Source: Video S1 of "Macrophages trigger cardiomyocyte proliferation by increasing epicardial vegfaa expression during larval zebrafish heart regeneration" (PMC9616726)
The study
The authors use a laser to injure the tip (apex) of the heart ventricle in living zebrafish larvae at 72 h post-fertilization, follow the heart over the next 48 h, and ask what macrophages do there.

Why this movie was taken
It is part of the basic description of macrophages in this injury model. The larva carries two macrophage reporters: mpeg1:GFP (green) and csf1ra-driven mCherry (magenta); where both overlap the signal looks white or pale. The heart muscle is not labelled. Imaging is light-sheet microscopy synchronized to the heartbeat, so the beating heart is captured at a set phase of contraction; the larva is anaesthetised and embedded in agarose at about 23°C. Single panel. The drawn white outline marks the ventricle and the small circle, labelled in the first frame, marks the laser lesion. The paper gives scan intervals of 3-5 min for its time-lapses. Printed clock: 6.0 to 14.7 h post injury (hpi). Scale bar 50 µm.

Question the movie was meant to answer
Which reporter or reporters do the labelled cells at and around the injured ventricle carry, and what are their shapes and behaviour over time?

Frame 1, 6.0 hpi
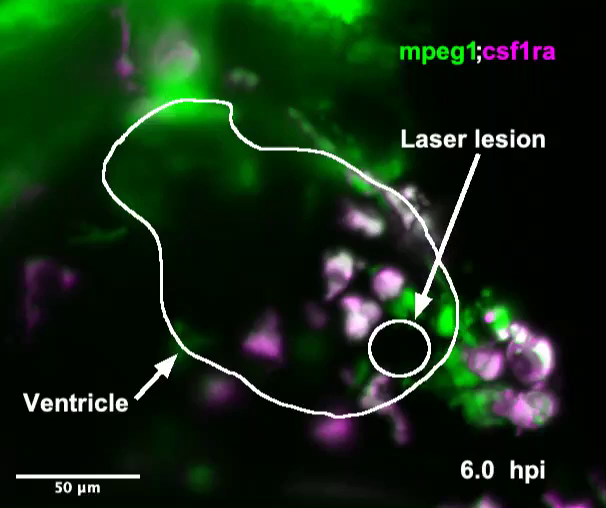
The zebrafish ventricle at three days is a thin beating chamber: a layer of cardiomyocytes lined by endocardium, next to the pericardial space. Macrophages survey such tissue, and in other wounds they follow damage signals from dying cells, engulf debris and influence inflammation and repair. Here the laser has killed muscle at the ventricular apex, and the two reporters ask whether the responding cells are one macrophage population or several. mpeg1 marks macrophages broadly, though a few neutrophils can carry mpeg1 reporters; csf1ra encodes a CSF1 receptor supporting macrophage survival and migration. Neutrophils lack the csf1r reporter [PMC7604347], but some pigment cells express the gene, so carrying both reporters is the best evidence of identity.

By 6 hpi labelled cells crowd the apex, with few over the rest of the ventricle; in comparable injuries macrophages gather at the lesion from 2 hpi [PMC7604347]. Most csf1ra-positive cells also carry mpeg1. Even the csf1ra-dominant cell at mid-ventricle has about half as much mpeg1 as csf1ra signal, so it is mpeg1-dim rather than csf1ra-only. Cells with mpeg1 alone sit beside the lesion. Most cells near the wound are rounded or stubby with few long processes. Several just beyond the apex have dark interiors, possibly phagosomes holding debris, although nuclei could look similar. The lesion circle itself holds no obvious labelled cell. A single view cannot show whether cells overlying the ventricle are in its wall, on its surface or in its lumen.

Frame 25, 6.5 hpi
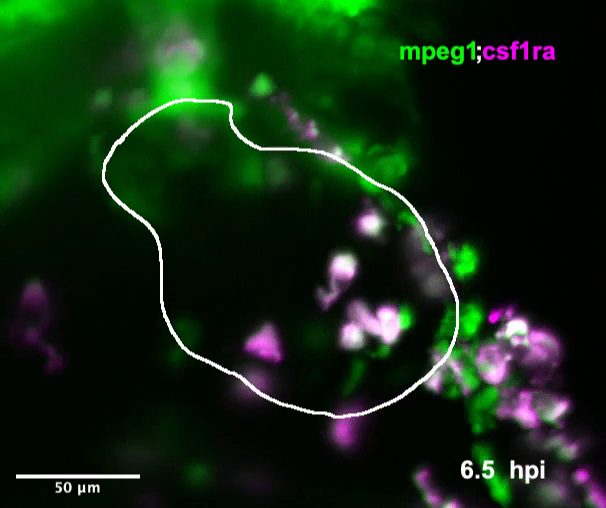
The labelled cells separate by behaviour as well as by reporter. Next to the lesion, an mpeg1-dominant cell that was compact at 6.0 hpi becomes ragged and branched by 6.3 and sends its branches over the lesion site itself, which was empty at the start; only small compact patches of that signal remain there at 6.5. Such fast remodelling suggests actin-driven protrusion and probing of damaged tissue. The double-positive cells over the ventricle stay mostly rounded and shift little, though some draw close together at the lesion's edge, where they may be contacting or engulfing debris. The csf1ra-dominant cell farther from the wound hardly moves.

Outside the apex, the cluster loosens and elongated cells, both double-positive and mpeg1-dominant, now trail away from it. They could be recruits arriving or cells leaving; at this spacing I cannot tell. The earlier impression of mostly rounded cells therefore needs qualifying: some cells switch shape within minutes. Whether the two reporter profiles are distinct subsets, activation states or uneven transgene expression remains open.

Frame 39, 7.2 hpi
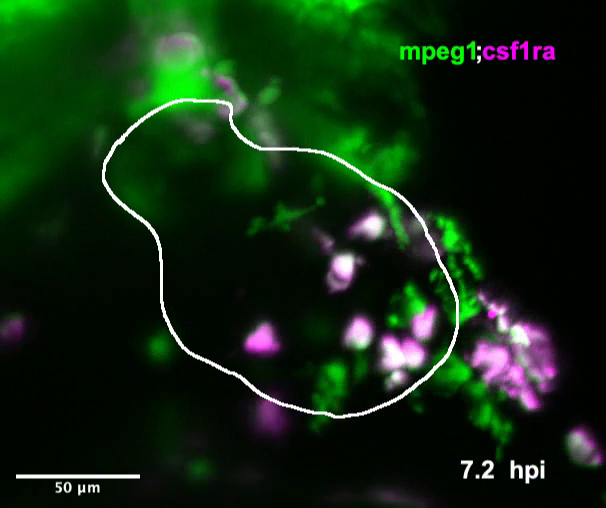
Macrophage traffic now runs both ways across the apical margin. A double-positive strand that lay on the margin at 6.5 hpi slides outward past the cluster, roughly 40 µm between 6.6 and 6.8, and is then lost from view. At the same time an mpeg1-dominant cell works its way in across the margin from 6.7 to 6.9 and ends, ragged, among the double-positive cells, probably by actin-driven crawling.

Another mpeg1-dominant cell crawls over the ventricle from its base toward the apex. It is first faintly visible at 6.7 hpi and advances roughly 40 µm in about half an hour while throwing out and withdrawing branches. Damage signals may be guiding it, but one track cannot prove attraction. Along the outer apical wall, a compact mpeg1-dominant cell stretches into a ragged strand, probably spreading over the surface.

The double-positive cells near the lesion stay rounded but repeatedly swap contacts, and most of the group shifts toward the apical edge, so "shift little" no longer fits them. The csf1ra-dominant cell at mid-ventricle stays put. Beyond the apex, an elongated cell in the trailing file draws up against the cluster, favouring arrival for it.

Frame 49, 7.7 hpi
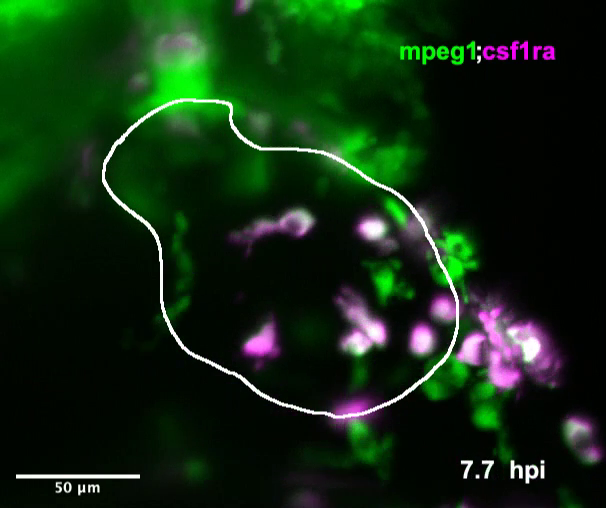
Both macrophage types keep moving in both directions relative to the wound, so this looks like local patrolling and turnover rather than simple one-way recruitment. The mpeg1-dominant crawler reverses course and by 7.7 hpi lies stretched along the ventricular side opposite the apex, so the earlier suggestion that damage signals were guiding it no longer fits. Just after 7.2 hpi, an elongated double-positive cell appears at the apical margin and travels roughly 35 µm outward before leaving view. This adds a second outward exit, although the cell may have emerged from another depth.

A double-positive cell at mid-ventricle also switches from rounded to elongated, moves toward the base and ends with a long tapering process. This corrects the earlier link between reporter profile and shape: double-positive cells can polarise too, presumably through actin remodelling. Others near the lesion stay rounded while exchanging contacts, and the mid-ventricular csf1ra-dominant cell stays in place. The mpeg1-dominant strand along the apical wall draws back into compact, hollow-looking bodies, possibly containing phagocytic vacuoles.

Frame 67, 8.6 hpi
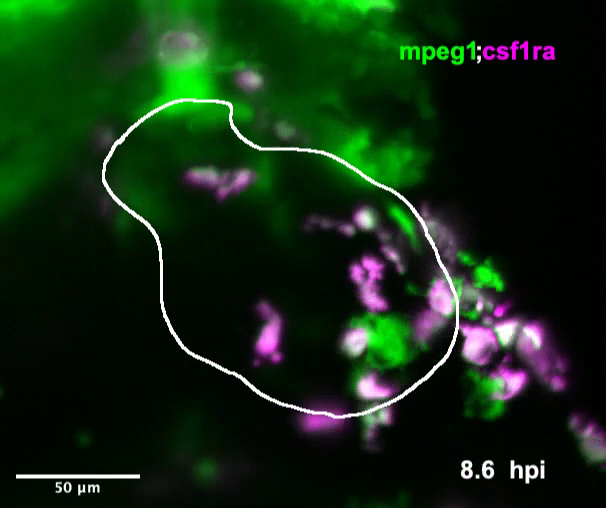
Macrophages with different reporter profiles now meet beside the lesion. The branched mpeg1-dominant cell moves toward the double-positive group from about 7.8 hpi and arches over it by 8.1. At 8.0 a csf1ra-rich cell stretches across the apical margin, then draws inward, and at 8.2-8.3 its body lies inside the arching cell's mpeg1 rim. It could be cupped, sharing a debris target or lying at another depth. Engulfment is unlikely: from 8.4 the csf1ra-rich cell sends a process toward the base, and by 8.6 it is pulling clear intact.

Meanwhile a second mpeg1-dominant cell creeps along the inner side wall, about 20 µm between 8.3 and 8.5, and joins the group. The broad, hollow-looking mpeg1 body at 8.6 therefore probably combines two cells rather than showing one that has spread.

The double-positive crawler goes roughly 35 µm to the base by 8.2, then mostly reshapes in place. Another double-positive cell near the outer wall grows a beaded process, and the stationary csf1ra-dominant cell elongates, showing that remaining in place does not mean being inactive. The mpeg1-dominant crawler contracts to a spot and is lost from view.

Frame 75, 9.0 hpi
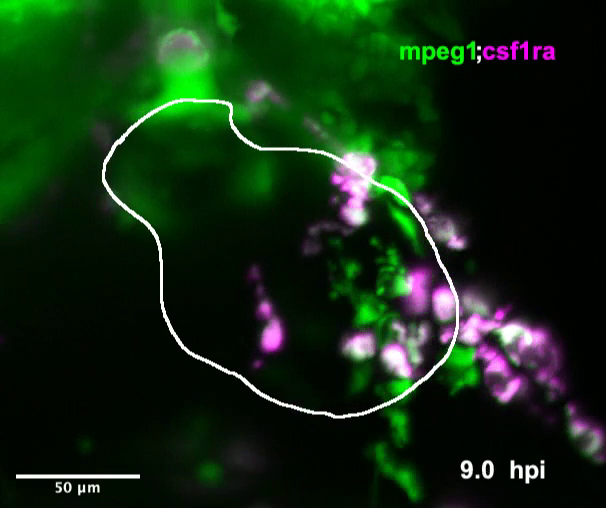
The macrophages reshuffle around the apex, and the broad mpeg1-dominant body turns out to be a brief state. By 8.7-8.8 hpi it parts into ragged branches around the double-positive cells, as expected if more than one cell formed it, while a further branched mpeg1-dominant cell appears near the apical wall; by 9.0 their fine processes interlace across the apical third, consistent with actin-driven probing. The adjacent double-positive cell is still rounded and distinct, which argues against lasting engulfment.

The double-positive crawler at the base has turned back: after 8.7 it travels about 50 µm along the side wall in roughly 15 minutes, meeting the lobed csf1ra-rich cell that has moved away from the lesion group. Contact may organise this clustering, but a shared target would look similar. The mid-ventricular csf1ra-dominant cell keeps its body in place while extending a long beaded process.

A blurred csf1ra-rich cell crosses from the side wall to the apical third, about 70 µm in 15 minutes. Ventricular macrophages in comparable larvae average 2.1 µm/min [PMC7604347], so this could be an unusually fast crawl, passive transport or more than one cell at uncertain depth. Outside the apex, an elongated mpeg1-dominant cell approaches the ventricle, probably a new arrival.

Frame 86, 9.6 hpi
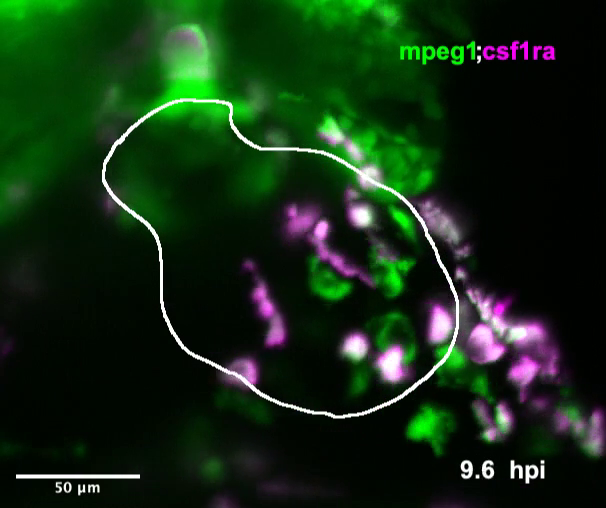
Macrophages keep redistributing around the apex, and one double-positive cell gives the clearest evidence of departure so far. Ragged beside the lesion at 9.0 hpi, it shifts to the apical margin by 9.3, stretches across it into a thin strand and ends up beyond it by 9.6, roughly 50 µm away. Its deformation suggests squeezing through or crawling around the wall, though depth is unresolved. A different, brighter double-positive cell in the cluster beyond the apex sends a beaded process along the outside of the wall toward the base from about 9.3.

The interlaced mpeg1-dominant branches retract by about 9.3 into three compact bodies, two hollow by 9.6. They may be switching from probing to handling engulfed material, but no uptake is visible. The mpeg1-dominant cell outside rounds up instead of entering.

The blurred csf1ra-rich cell heads back toward the base and meets the lobed cell; one of them then extends a long process alongside the mpeg1-dominant bodies. This strengthens the case that csf1ra-rich cells can be motile, while the mid-ventricular one remains anchored. Another rounded csf1ra-rich cell appears beside it at 9.4, then lies at the side wall; its origin is unseen.

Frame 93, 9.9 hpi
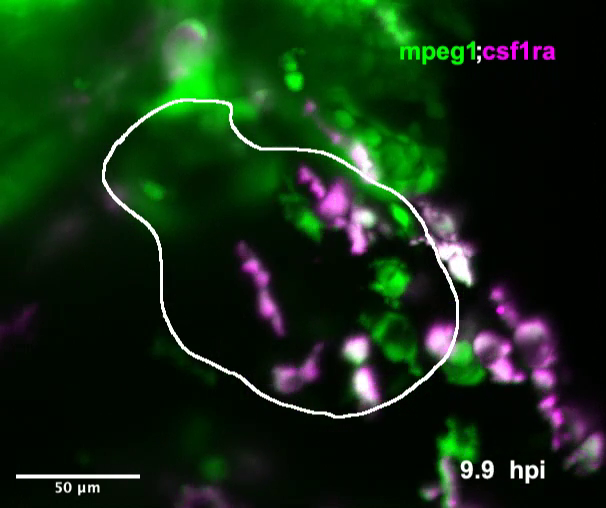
Macrophages crawl along the outside of the wall as well as across it. The bright double-positive cell of the distal cluster, whose beaded process already ran along the outer wall, shortens into a compact body that glides roughly 30 µm toward the base, probably by anchoring its front and pulling in its rear. Fine processes stay against the wall. The double-positive cell that left the lesion earlier is a separate cell: until about 9.8 hpi it lies farther out beside the rounded mpeg1-dominant cell, so its exit is not reversed here.

Inside, the csf1ra-rich process lying between the mpeg1-dominant bodies branches and its cell withdraws baseward, joining the formerly blurred csf1ra-rich cell. That cell now sharpens and shows a beaded process, suggesting it changed depth. One hollow mpeg1-dominant body becomes ragged and moves about 25 µm the same way, while a second stays put with short spikes and a third keeps its dark centre, possibly a large phagosome. Hollow shape is therefore reversible rather than a fixed cell type.

The side-wall csf1ra-rich cell moves inward about 15-20 µm and extends a process, while the mid-ventricular one remains anchored, so motility varies within this profile.

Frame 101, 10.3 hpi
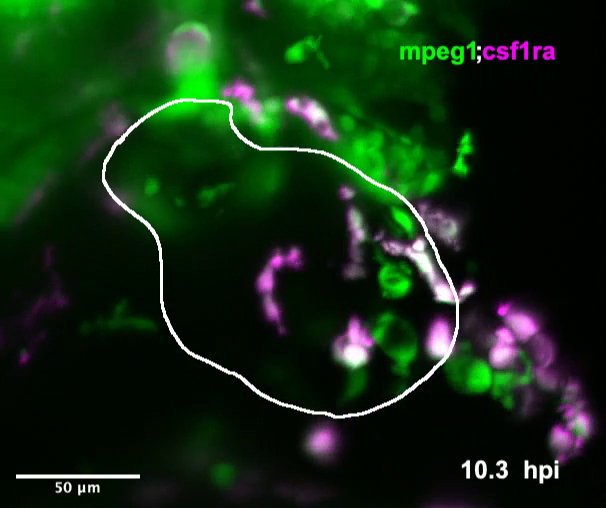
Macrophages keep exchanging across the ventricular outline, and the bright double-positive cell on the outer apical wall reverses. Compact until about 10.1 hpi, it then stretches along and inside the outline toward the apex, with forked processes at its other end reaching a hollow mpeg1-dominant cell. This supports crawling along the wall, though entry into the tissue is unproven. Nearby, a rounded double-positive cell that has held its place near the outer wall since the movie began also stretches into a thin strand, so long residence does not fix its shape.

A double-positive cell at the side wall elongates across the margin and rounds up outside by 10.1, while a csf1ra-rich cell travels about 25 µm to meet the double-positive cell that remains. The formerly lobed csf1ra-rich cell probably moves about 55 µm baseward and out of the outline, so this profile includes fast migrants; the mid-ventricular one only hooks its process.

Beyond the apex, a ragged mpeg1-dominant cell advances about 30 µm and pushes branches into the mixed cluster, a clear local arrival. One hollow mpeg1-dominant cell spreads briefly, then recompacts; the other stays rounded, perhaps processing debris.

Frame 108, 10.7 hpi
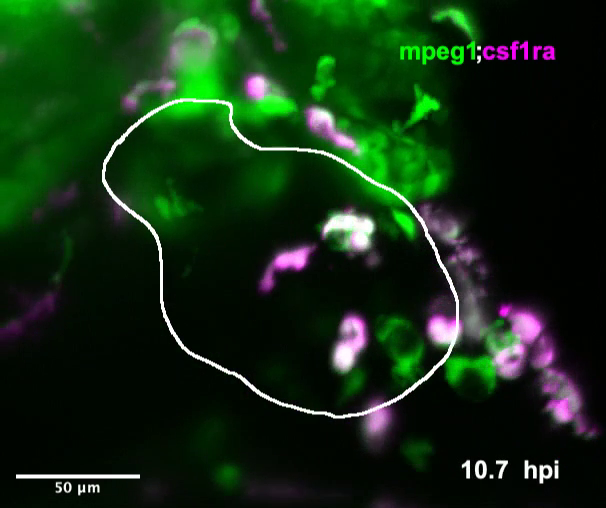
Two macrophages with different reporter profiles converge away from the lesion, weakening the idea that their contacts depend on the wound margin. The double-positive cell stretched along the apical wall releases its rear and pulls up by 10.4 hpi into a bright body nearer mid-ventricle. Its forked end was therefore the front, correcting the earlier reading of movement toward the apex. The neighbouring hollow mpeg1-dominant cell loosens and moves with it; by 10.7 the double-positive cell arches over remaining mpeg1 signal. Partial engulfment, contact or overlap in depth are all possible.

The mid-ventricular csf1ra-dominant cell briefly reaches toward this pair, then retracts and reorients with little net travel.

Beyond the apex, the mpeg1-dominant newcomer mingles with double-positive cells, while its neighbour rounds smoothly, then opens into a cup from about 10.6. That resembles a phagocytic cup or large vacuole, but no captured target is visible. The double-positive cell outside the side wall travels roughly 25 µm back to the margin, so that exit also reverses.

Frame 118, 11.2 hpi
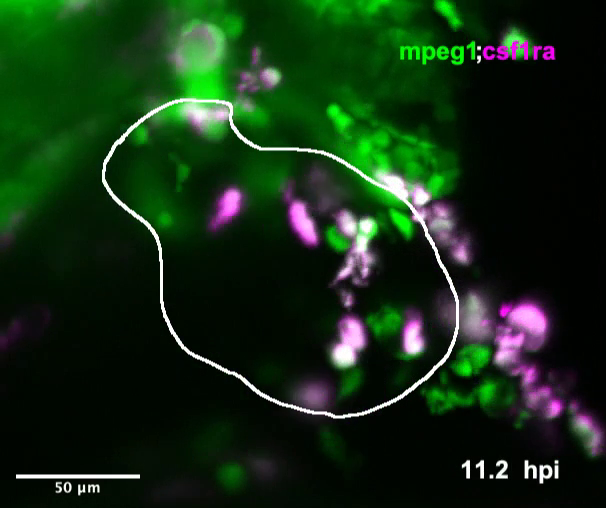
The mid-ventricular csf1ra-dominant cell moves by flowing through its own process. From about 10.75 hpi it hooks a thin process beside the hollow mpeg1-dominant cell; the tip swells by 10.8, the V-shaped link stays continuous, and by 11.0 the body lies in the new arm, roughly 15 µm away. A separate csf1ra-rich cell appears about 35 µm off at 11.0 with no visible link, then moves toward the base at up to 10 µm/min before slowing. Macrophages on comparable ventricles average 2.1 µm/min [PMC7604347], so it may have entered from another depth or been carried; division is not excluded.

The double-positive/mpeg1 pair separates by 10.8 into a compact double-positive body beside a hollow mpeg1-dominant one, arguing against lasting engulfment. The double-positive body then pushes branched processes toward the lesion group, probably probing.

Beyond the apex, the mpeg1-dominant cup closes into a ring, and at 10.95 it surrounds most of a bright csf1ra-rich body. Three minutes later the body is gone and the ring is opening into ragged branches. A csf1ra-rich cell lay about 30 µm away just before, so brief cupping of a passing cell or overlap in depth both fit; capture is not shown.

A double-positive cell slides roughly 35-40 µm along the outer wall apexward, while the one at the side wall passes back inside the outline and blurs, leaving tissue entry unproven.

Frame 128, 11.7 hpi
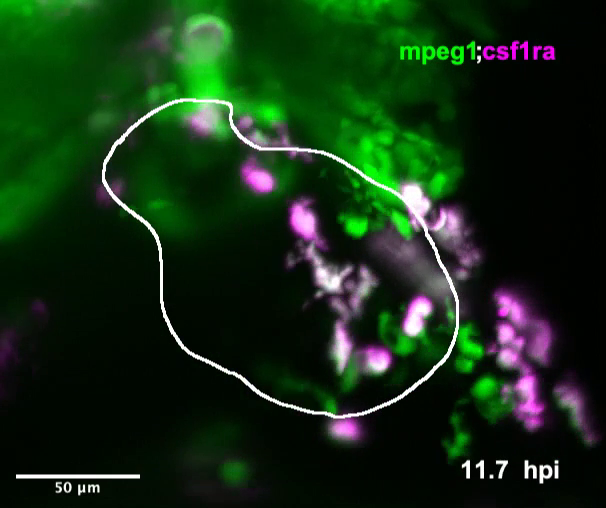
Close contacts form and dissolve around the lesion while the cells stay distinct, pointing to probing rather than engulfment of one another. An mpeg1-dominant cell moves against a rounded double-positive neighbour by 11.4 hpi and cups it at 11.5, then breaks into ragged branches around it by 11.7. The neighbour remains bright throughout, although overlap in depth could mimic cupping. The adjoining double-positive pair parts into two bodies at 11.3-11.4; their different reporter balance beforehand favours separation over division.

Nearer mid-ventricle, a star-shaped double-positive cell with long, thin processes resolves beside a rounded one by 11.4, so the branching I attributed to one cell may have involved two. By 11.7 both appear ragged, probably through actin remodelling.

The mid-ventricular csf1ra-dominant cell now withdraws its process and rounds up in place, while another zigzags about 20 µm between views, by crawling or passive displacement. The blurred side-wall double-positive cell sharpens outside the outline, reversing direction again.

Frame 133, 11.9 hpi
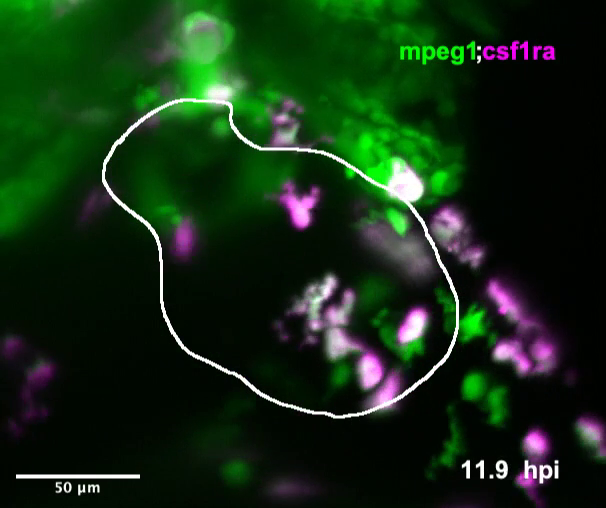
A csf1ra-rich cell near the base becomes a fast migrant. It stretches by 11.7 hpi, then crosses to the side wall opposite the apex, covering about 40 µm in under 15 minutes and alternating between elongated and rounded shapes. The other mid-ventricular csf1ra-dominant cell keeps its body in place, drops the process reaching toward the star-shaped double-positive cells and sprouts short branches toward the base. Those double-positive cells shift toward the lesion group, so this contact dissolves too.

Beside the lesion, the mpeg1-dominant cell rounds into a hollow ring next to its double-positive neighbour, then turns ragged again. The bright neighbour stays outside the ring's dark centre, further weakening engulfment; its switching between one and two lobes is either reshaping or two overlapping cells.

The double-positive cell outside the side wall moves roughly 20 µm back inside the outline and meets a rounded double-positive cell, reversing once more. Beyond the apex, another double-positive cell rounds up and moves away from the cluster, probably departing.

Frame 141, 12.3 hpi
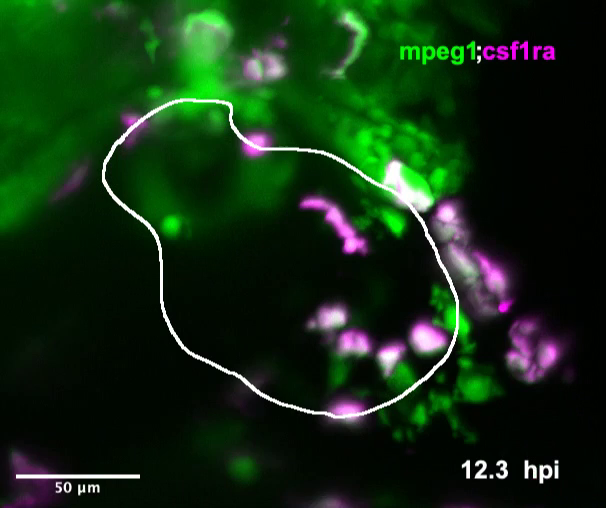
The mid-ventricular csf1ra-dominant cell again shifts from probing to migration, this time toward the apex. Its baseward branches vanish, a process reaches apexward, lengthens into a beaded strand by 12.2 hpi, and by 12.3 the rounded body has flowed into it, carrying the cell about 15 µm. Actin-driven extension followed by rear contraction would explain this. Another csf1ra-rich cell crosses from the side wall to the opposite basal margin, about 55 µm in 15 minutes.

Near the lesion, contacts dissolve: the bright double-positive cell separates intact from its mpeg1-dominant neighbour, again arguing against engulfment. Other double-positive cells overlap, then part into a chain of compact bodies, while the lacy one fades from view, probably leaving the imaged depth.

The blurred double-positive cell lying inside the apical wall slips out across it and elongates beside a csf1ra-rich cell. At the apex, an mpeg1-dominant cell moves onto the margin, and others branch nearby, so traffic still runs both ways.

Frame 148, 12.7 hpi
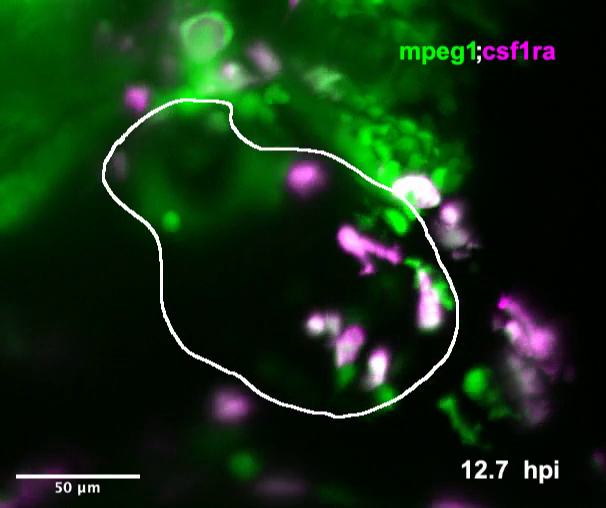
The apical macrophages change partners through coordinated crawling and probing. The mpeg1-dominant cell at the apical margin sends a slender process along the inner side of the outline from 12.4 hpi. Its body follows and its rear withdraws by 12.6, so it probably follows the wall surface, though depth is uncertain. The mid-ventricular csf1ra-dominant cell pulls in its baseward tail, then forks toward the apex; by 12.7 one tip meets the mpeg1-dominant cell's process. A rounded double-positive cell stays put until 12.6, then quickly elongates and joins it too. This contact resembles probing; nothing shows uptake.

Outside the apex, a double-positive cell leaves the wall to join its neighbours, while branched mpeg1-dominant cells pull apart, one rounding up.

Other csf1ra-rich cells are quicker: one leaves the side-wall margin and travels roughly 45 µm baseward in about 20 minutes, while another at the opposite basal margin appears to move inward, mostly after 12.6.

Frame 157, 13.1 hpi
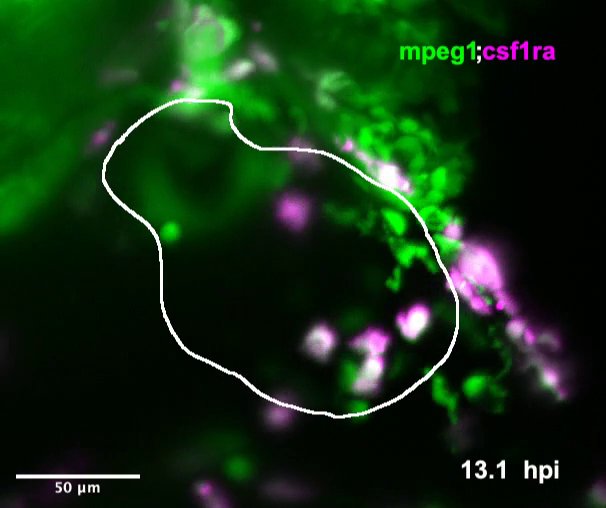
The long-resident csf1ra-dominant cell now leaves the ventricular area, or at least its outline, completing its switch from anchored probing to migration. It pulls up against the apical margin by 12.8 hpi, stretches into a strand along it at 12.9, and by 13.0-13.1 lies across and just outside the outline, roughly 45 µm from the start. The broad csf1ra-rich body beside it at 13.1 is mostly another cell, which arches along the outside of the wall at 13.05 and then spreads, so the two now overlap; depth is unresolved.

The mpeg1-dominant partner curls alongside it, compacts, then branches and stays inside, while the rounded double-positive cell separates by 12.8. That three-way contact was therefore brief probing.

Outside the apex, double-positive and csf1ra-rich cells spread into a ragged file linking the wall to the distal cluster by 12.9, possibly a shared migration route. The bright double-positive cell on the outer wall elongates and slides baseward. Near the lesion, another double-positive cell reaches the margin at 12.8, then rejoins its neighbours.

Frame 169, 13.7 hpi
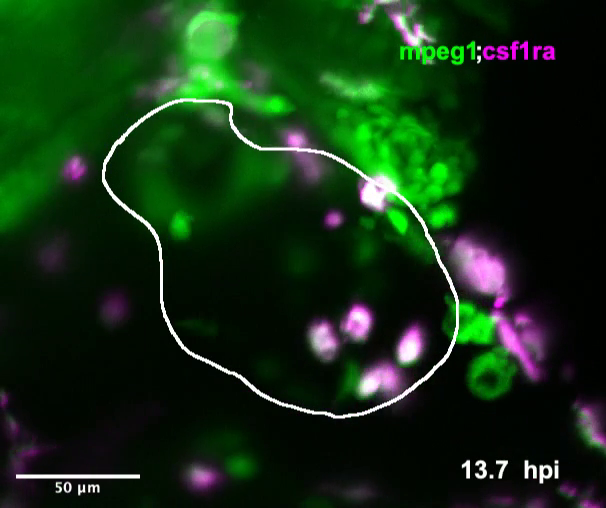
The macrophages at the apex switch from probing to compact states, while others keep trading places across the wall. The mpeg1-dominant cell I described as staying inside sends a strand to the margin at 13.2 hpi and is gone from inside by 13.3, when compact mpeg1 bodies lie just outside. It probably crossed, though depth is uncertain. Branched mpeg1-dominant cells beyond the apex also retract, and by 13.5 one forms a ring about 20 µm across that persists. A large vacuole or phagosome could explain its dark centre, but no uptake is visible.

A rod-like csf1ra-rich strand separates from the broad body outside from 13.6, as expected if overlapping cells are parting; whether it is the former resident cannot be told.

Meanwhile, a blurred csf1ra-rich cell enters from the side wall and probably travels about 40 µm to the double-positive group, whose members stay compact and swap neighbours. The bright double-positive cell on the outer wall arcs inward at 13.4, then rounds up astride the outline. A second csf1ra-rich cell at mid-ventricle is replaced by a small spot, perhaps a remnant or a cell leaving the imaged depth.

